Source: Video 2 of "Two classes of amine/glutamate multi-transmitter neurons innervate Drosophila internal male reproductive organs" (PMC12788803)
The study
The authors map the neurons that innervate the seminal vesicles, accessory glands and ejaculatory duct of adult male Drosophila melanogaster, and block transmission in chosen neurons to test their role in reproduction.

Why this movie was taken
It is the experimental counterpart of a control movie (Video 1). A subset of serotonergic neurons (TRH-AD/VT019028-GAL4-DBD) expresses BONT-C, which cleaves syntaxin and blocks synaptic transmission. ProtB-GFP (green) labels sperm nuclei. The male was separated from a virgin female 10 min after mating began and dissected immediately; the isolated reproductive system was filmed on a fluorescence stereomicroscope. In this system, paired seminal vesicles fuse into a narrow sphincter that leads into the single ejaculatory duct. There is one panel and no structure is labelled. The printed clock runs from 0 to 54.295 s (read as seconds). Scale bar 75 µm. File number and scale bar match this video; no genotype is printed in the frames.

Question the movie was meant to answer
Where are the labelled sperm in the reproductive system of this male, and does their distribution change during the recording?

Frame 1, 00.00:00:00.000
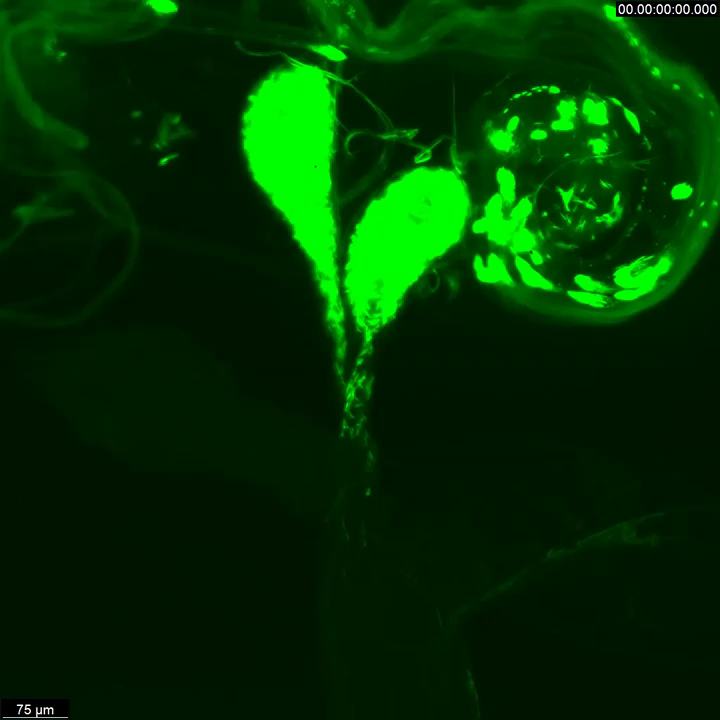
The male's stored sperm lie almost entirely upstream of the ejaculatory duct, even though he was dissected 10 min into mating. ProtB-GFP marks the protamine-packed, needle-shaped nuclei of late spermatids and mature sperm, so tails and most tissue stay dark. The coiled tube beside the vesicles is probably testis: its compact bright clusters fit bundles of sister spermatid nuclei maturing together.

Normally, sperm leave the testes and are stored in the paired seminal vesicles. During copulation, muscle in the vesicle walls is thought to drive them through the sphincter into the ejaculatory duct, where they join accessory gland fluid. In other work, activating serotonergic abdominal neurons stimulates sperm transfer (PMC6026680). BONT-C should stop the chosen serotonergic neurons from releasing transmitter, testing whether their output is needed for this emptying.

Both vesicles are so packed that their signal saturates, hiding any modest loss. Full vesicles are not the abnormality: in the companion control male they saturate too, yet several dozen nuclei lie along the duct. Here the tapered outlets hold sperm, individual nuclei become resolvable where the outlets meet, and beyond a sparse trail one lone nucleus sits near the mouth of the presumed duct, a faint wide outline that is otherwise nearly empty. This fits failed emission, but one still frame cannot separate blocked entry from sperm that already passed through, and dissection could have displaced the few stragglers.

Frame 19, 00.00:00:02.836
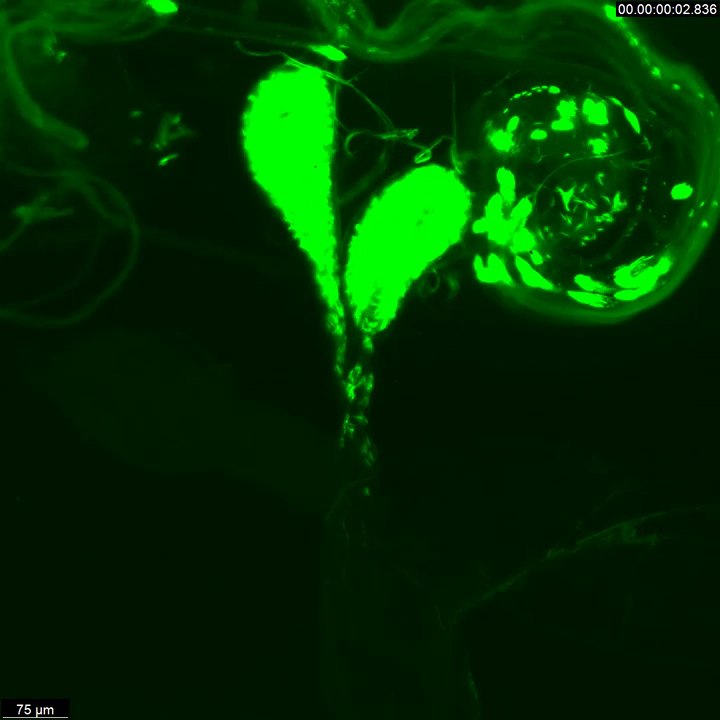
The sperm in the outlets are already moving, but they are not being delivered to the ejaculatory duct. Over about 3 s, the nuclei in the outlets and at their junction regroup from a nearly continuous stream into clumps with gaps between them. A break opens in the file below the shorter vesicle, leaving a short stub of nuclei at its tip, while others gather just inside.

A few stragglers on the longer vesicle's side edge about 10 µm toward the duct, whereas the lone nucleus at the duct mouth barely shifts. Bundles in the testis coil hold position, so this is local rather than drift of the whole preparation. The bodies of both vesicles keep their width to within a few micrometres, so the sperm's own beating tails are the likelier cause; a weak squeeze confined to the outlet is not excluded. BONT-C silences only the chosen serotonergic terminals and should leave sperm motility intact.

No sperm pass the lone nucleus, and the presumed duct remains almost empty. That suggests movement without net emission, though 3 s is too short to establish a block.

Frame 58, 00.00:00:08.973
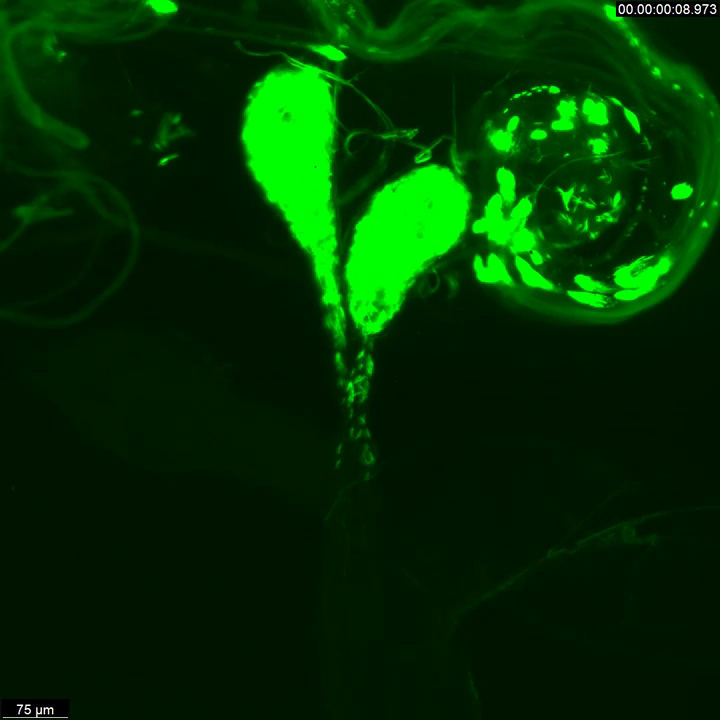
Individual sperm now move in opposite directions within the same lumen, so this is swimming rather than emission. Over these 6 s the lone nucleus at the duct mouth withdraws about 17 µm toward the junction, at roughly 3 µm/s, while a file on the longer vesicle's side advances a similar distance toward the duct. A squeeze or a flow should have carried both the same way. Higher up, clumps where the outlets meet loosen into separate nuclei, and the presumed ejaculatory duct stays almost empty.

Small dark pockets within the packed vesicles also shift, so stored sperm rearrange too, yet neither vesicle visibly shrinks. Loose nuclei in the middle of the testis coil change arrangement while the compact bundles around them stay put. This agrees with other work in which some sperm already swim slowly in the posterior testis (PMC10786823).

Motile sperm that make no shared advance would fit a missing muscular drive or a closed sphincter, either of which could follow from serotonergic silencing. This movie cannot tell them apart, and saturation could hide a small loss from the vesicles.

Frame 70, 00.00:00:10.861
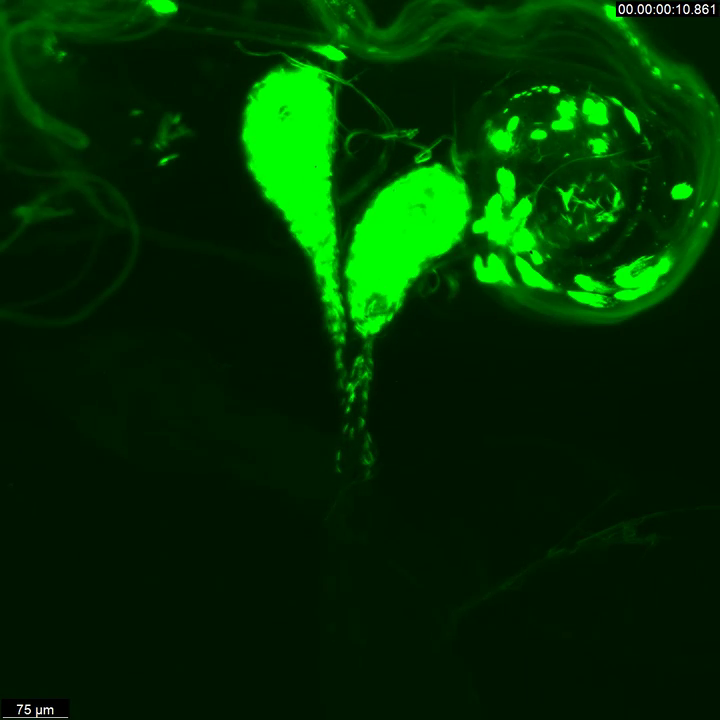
The sperm are rearranging right at the exit of the shorter vesicle, but still none are being added to the ejaculatory duct. Within about 2 s a thinly filled pocket just inside the vesicle's lower end enlarges and takes on a ring-like form, while bright nuclei stay packed at the tip and its neck holds only a few. Densely stored sperm probably slide and turn together here, their beating tails making a local whorl; a small focus shift could also expose such a pocket.

Below the neck, the nuclei change from irregular clumps to looser files along the outlets, which could reflect sperm aligning with the narrow lumen or its walls. Nearest the duct, the file on the longer vesicle's side gains another 6-7 µm while the nucleus opposite slips back about 5 µm, so the two still move independently. A few nuclei beside them curl into a small loop against the wall. The vesicle outlines hold, so I see no emptying squeeze. Nuclei in the testis core rearrange too, again favouring the sperm's own motility, which evidently does not need the silenced serotonergic output.

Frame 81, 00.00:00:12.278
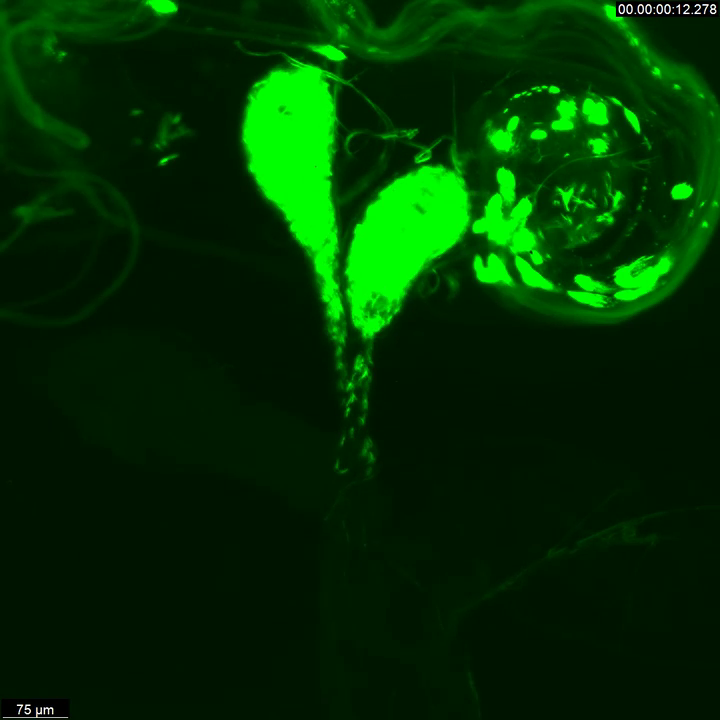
The foremost sperm on the longer vesicle's side reaches the lower end of the junction and begins to turn aside instead of entering the ejaculatory duct. Over about 1.5 s its nucleus, which had pointed along the outlet, bends into a hook and swings across the lumen, while its front gains only about 2 µm. The nucleus opposite continues to withdraw slowly. A needle that curls and changes heading in place is what a swimming cell would do on meeting a wall or a narrow exit; it could also be folded by its own long tail, which is unlabelled.

Inside the shorter vesicle, the ring-like pocket breaks into several small gaps among the nuclei, so it was a brief rearrangement rather than a sustained whorl. The vesicles keep their outlines.

The faint duct, the gland-like tissue beside it and a separate side branch brighten together, so this is an imaging change and says nothing about duct muscle. The duct itself shows no moving sperm.

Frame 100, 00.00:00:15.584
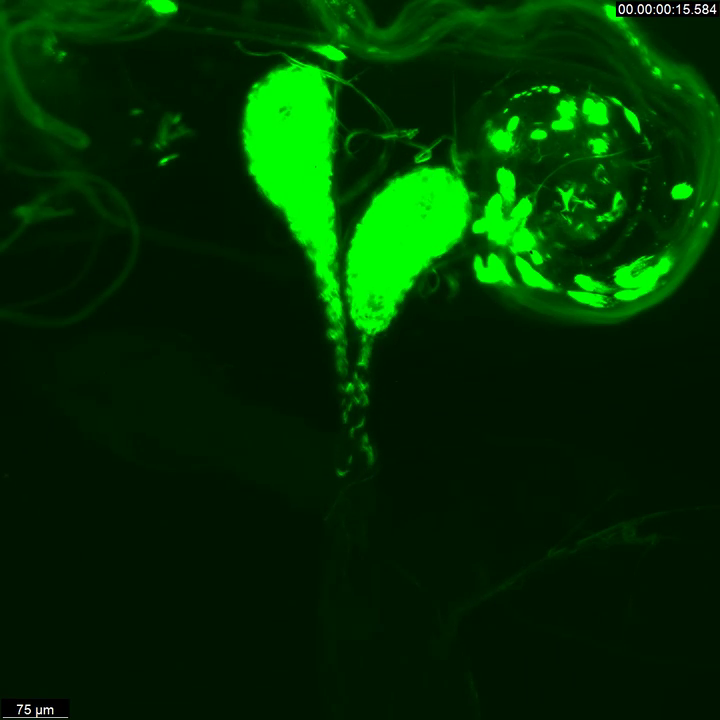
The foremost sperm turn round at the entrance of the ejaculatory duct, one after another. Over about 3 s the hooked nucleus completes its swing and now points back toward the junction. The nucleus that was following it reaches the same spot and begins to bend in the same way. Both move along their own length through the turn, as swimming cells would, and the group by the opposite wall draws back meanwhile. In the female tract Drosophila sperm travel tail first (PMC3098850); which end leads here cannot be told with only nuclei labelled.

At the shorter vesicle, the tapered lower end becomes rounder and its neck fills into a slim, more continuous file of nuclei. The faint edge of the vesicle hardly moves, so this is more likely sperm redistributing between tip and neck than a contraction, although weak tone in the neck cannot be excluded.

The vesicle bodies do not visibly shrink and no sperm pass the turning point. The duct outline fades in step with other faint tissue, an imaging effect. Turning back would fit a closed or very narrow exit, or sperm with no flow to carry them on.

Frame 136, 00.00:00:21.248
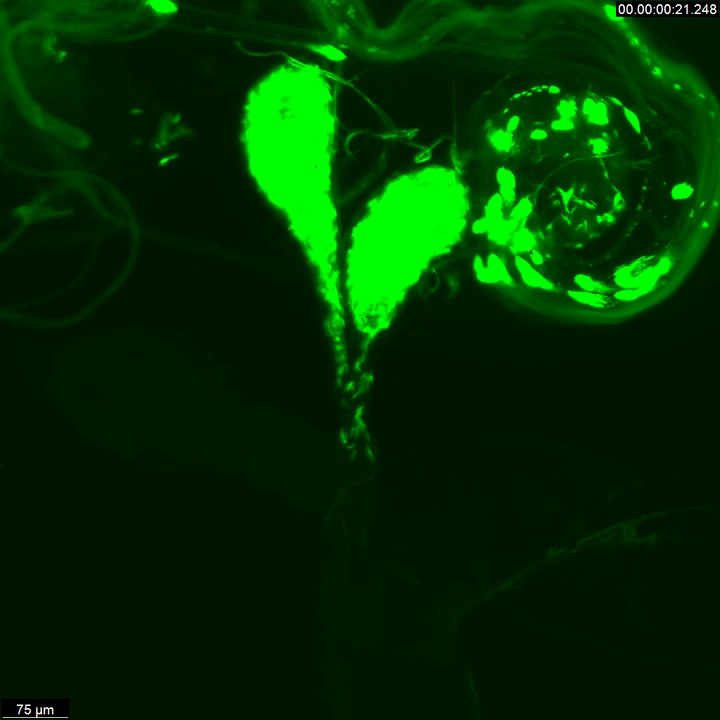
The sperm that turned at the duct entrance now travel back toward the junction. Two nuclei straighten into a file, slant across the lumen and withdraw by roughly 20 µm, about two nuclear lengths, over the last 4 s or so. They retreat along their own length after completing a turn, so swimming explains this better than being squeezed or dragged backward. Meanwhile one nucleus settles against the opposite wall and keeps its place while its neighbours move past, which argues against any strong contraction or bulk flow at the junction.

Over the same interval the neck of the shorter vesicle empties from a straight column to a thin, slanted file, while a sparsely filled pocket persists inside the vesicle's lower end. Fewer nuclei in the neck or a narrower lumen would look alike, but the vesicle's faint edge stays in place.

The duct still contains no clear sperm, and neither vesicle visibly shrinks. The tip of the trail thus shifts back and forth without net advance, which leaves weak vesicle drive and a closed exit both possible.

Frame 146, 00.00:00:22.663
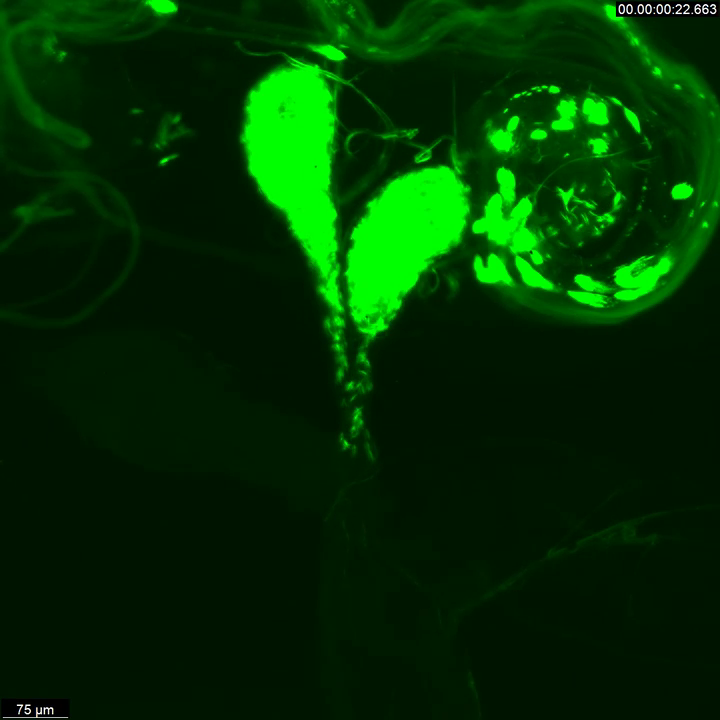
The outlet of the shorter vesicle refills with sperm without passing any into the ejaculatory duct. For about half a second its neck remains a thin, slanted file; over the next second its lower part becomes a straighter, better-filled column of separate nuclei. The pocket just inside the vesicle's lower end breaks up as nuclei move into it. The thinning of the neck was therefore brief and reversible, and probably reflects sperm shuffling between the vesicle tip and neck, although intermittent outlet tone could add to it.

Nuclei in the testis core, which shares no wall with this outlet, spread at the same time from a star-shaped cluster into many separate needles. Independent tail beating could change both sites, and a slight change in image sharpness could exaggerate it.

The foremost nuclei stay near the junction, having backed off a few micrometres more, and the one against the wall does not move. The duct remains almost empty and neither vesicle visibly shrinks. Sperm in the neck are thus still mobile, so a rigidly jammed plug there is unlikely, but weak expulsion and a closed sphincter both remain possible.

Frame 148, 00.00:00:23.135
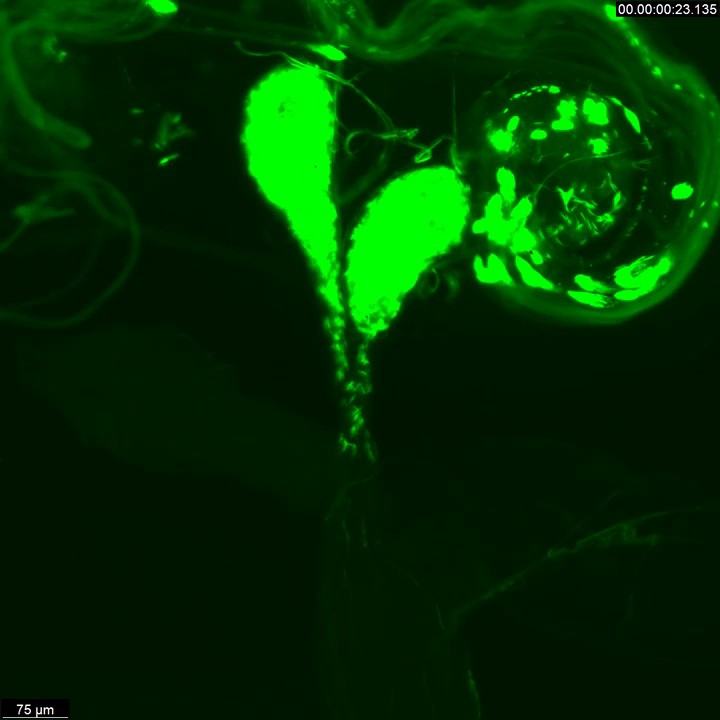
The sperm reshuffle only locally over this half second, and none enter the ejaculatory duct. Inside the lower end of the shorter vesicle, small gaps reopen among the nuclei. The neck below stays a short column of separate nuclei, so the refilling has neither continued into a flow nor clearly reversed. The foremost nuclei turn slightly but stay near the junction, and both vesicle bodies keep their outlines. This is what beating tails in a crowded store would produce without a propelling squeeze.

The needles in the testis core, the duct, the gland-like tissue and the side branch all look crisper or brighter at once, so the imaging changed rather than the duct. The faint threads this reveals in the duct lie where faint threads were visible at the start of the movie and are much dimmer than sperm nuclei upstream. They are therefore more likely tracheae or wall folds than emitted sperm, although a few out-of-focus sperm cannot be excluded.

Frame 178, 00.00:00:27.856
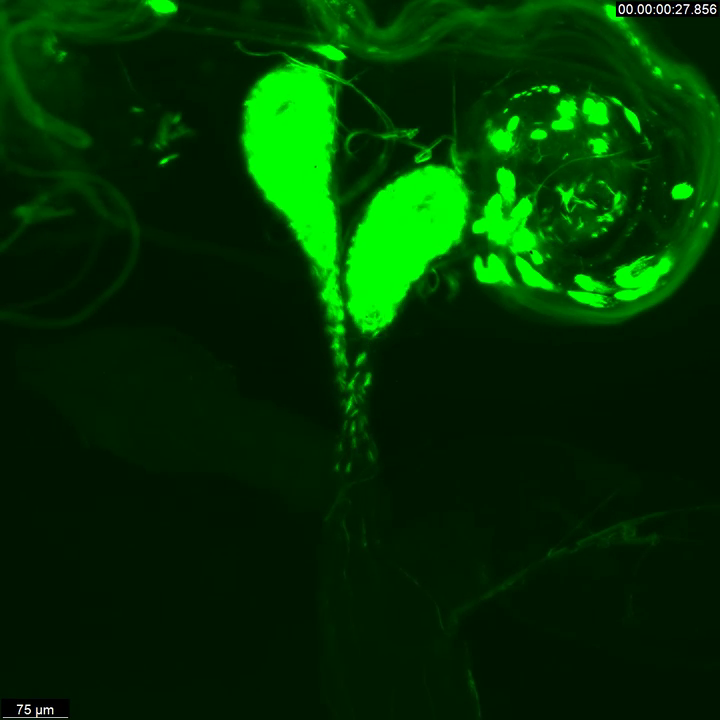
The foremost sperm creep back toward the ejaculatory duct and line up, but none visibly enter it. Over nearly 5 s they advance about 20 µm, roughly what they lost in the earlier withdrawal, as the tangled clumps at the junction become parallel, evenly spaced files. The nucleus lodged against the wall beside them does not move at all, so a bulk flow or a stretching of the lumen is unlikely; sperm swimming down the lumen in file explains the alignment better.

The shorter vesicle does not replace the nuclei leaving its neck: a gap opens below its tip and widens late in the interval, while nuclei pack more densely just inside. The neck may be pinched there, or vesicle drive may be too weak. The earlier refilling was therefore temporary. A dark pocket also appears in the upper part of the shorter vesicle, while its outline barely changes, so this fits internal rearrangement more than emptying.

The faint threads in the duct stay put as the sperm move, supporting wall folds or tracheae over emitted sperm.

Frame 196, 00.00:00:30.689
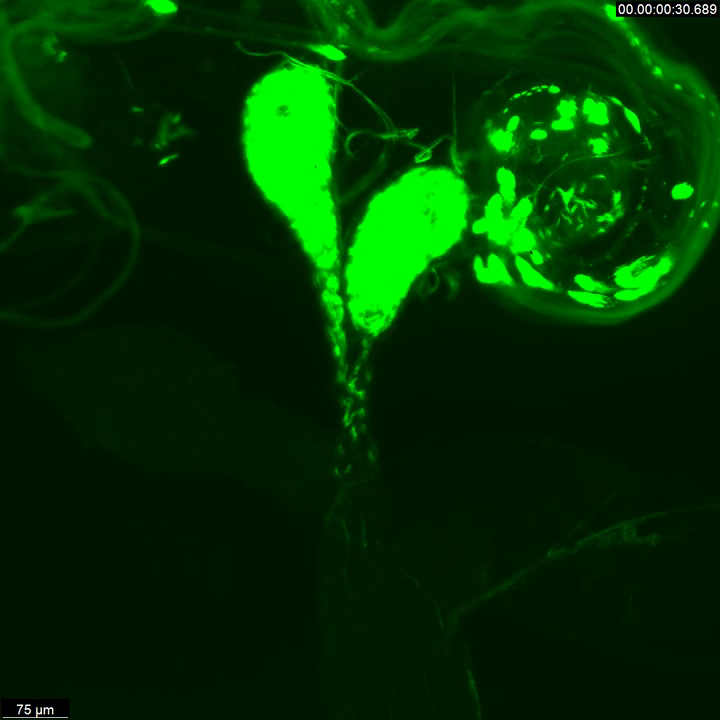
The two foremost sperm turn together at the lower end of the junction, so the creep toward the ejaculatory duct stalls. In the first second or so they gain only a few more micrometres; then their nuclei swing toward each other, join into a U and part again almost in place. Behind them the parallel files become crooked, zigzag clumps, while the nucleus against the wall stays still. Curling at the same place where earlier sperm turned fits cells swimming up to a narrow or closed exit, or cells that simply lack any flow to carry them on.

The gap below the shorter vesicle persists for about 1 s, then a thin file of nuclei bridges it. Either sperm slip out of the tip or those in the neck shift back toward it; individual nuclei cannot be followed well enough to tell. The interruption was therefore temporary, and any pinching at the neck was reversible. Gaps also open among nuclei in the longer vesicle's outlet, and the dark pocket in that vesicle's upper part rounds up, but neither vesicle visibly shrinks. The duct still receives no visible sperm.

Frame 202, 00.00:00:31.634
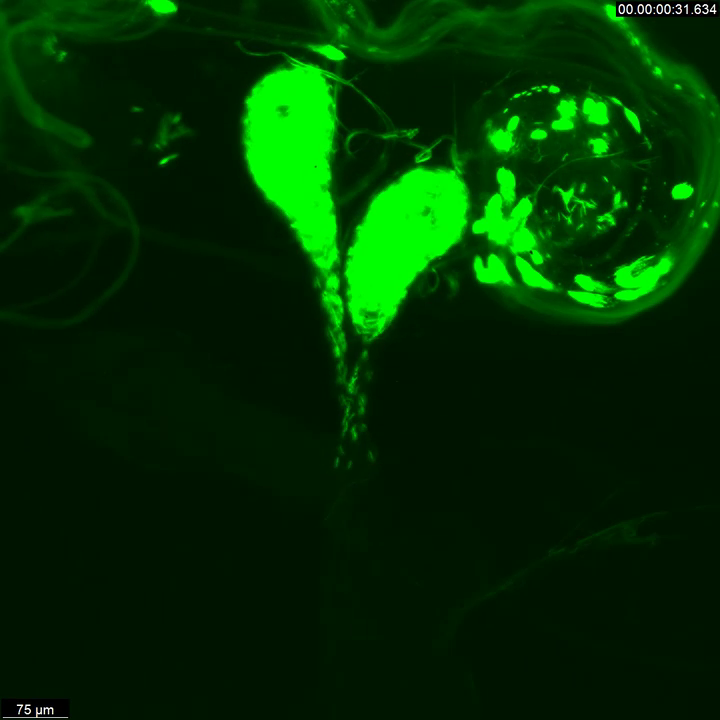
The foremost sperm part after their turn and head back from the ejaculatory duct. Within 1 s the two nuclei that had met in a U straighten, separate and withdraw by about 10 µm toward the junction. The zigzag clumps behind them persist for about half a second, then loosen into straighter nuclei mostly pointing along the outlets. Sperm therefore line up while moving backward as well as forward, so alignment is a poor sign of flow toward the duct. Tails beating in a narrow lumen would straighten them in either direction.

Inside the shorter vesicle's lower end, gaps among the nuclei widen and its tip becomes more pointed, while the file in the neck stays thin. The sperm may be shifting toward the outlet, but no surge follows, and neither vesicle visibly shrinks.

The duct, the tissue beside it and a separate side branch all dim together, an imaging change; very faint sperm in the duct could be missed.

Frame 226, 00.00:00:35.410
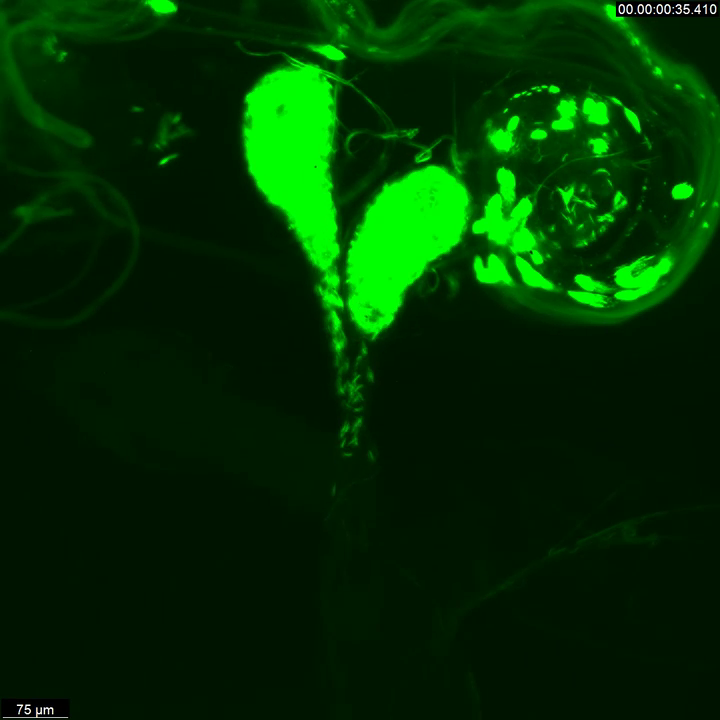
One sperm breaks ahead of the rest toward the ejaculatory duct while its neighbours fall back, so this is not bulk emission. For about 2 s the foremost nuclei retreat another 10 µm or so; then one on the longer vesicle's side moves about 30 µm onward in roughly 1.4 s, or 20 µm/s, to about the upper end of the faint duct outline. Meanwhile the others bunch into crossed clumps, undoing their alignment, and the nucleus lodged against the opposite wall does not stir. Such unshared movement in one lumen points to each sperm's own beating tail, because a muscular squeeze should carry neighbours together. In other work, sperm that have reached the ejaculatory duct also swim swiftly there (PMC10786823). If this nucleus lies inside the duct entrance, the exit is not completely sealed, which tilts me slightly toward weak vesicle drive over a tightly closed sphincter.

The shorter vesicle's tip becomes blunter again and its neck keeps only a sparse file, so no surge follows. Pockets in both vesicles shrink or break up, which fits internal rearrangement, and neither vesicle visibly empties.

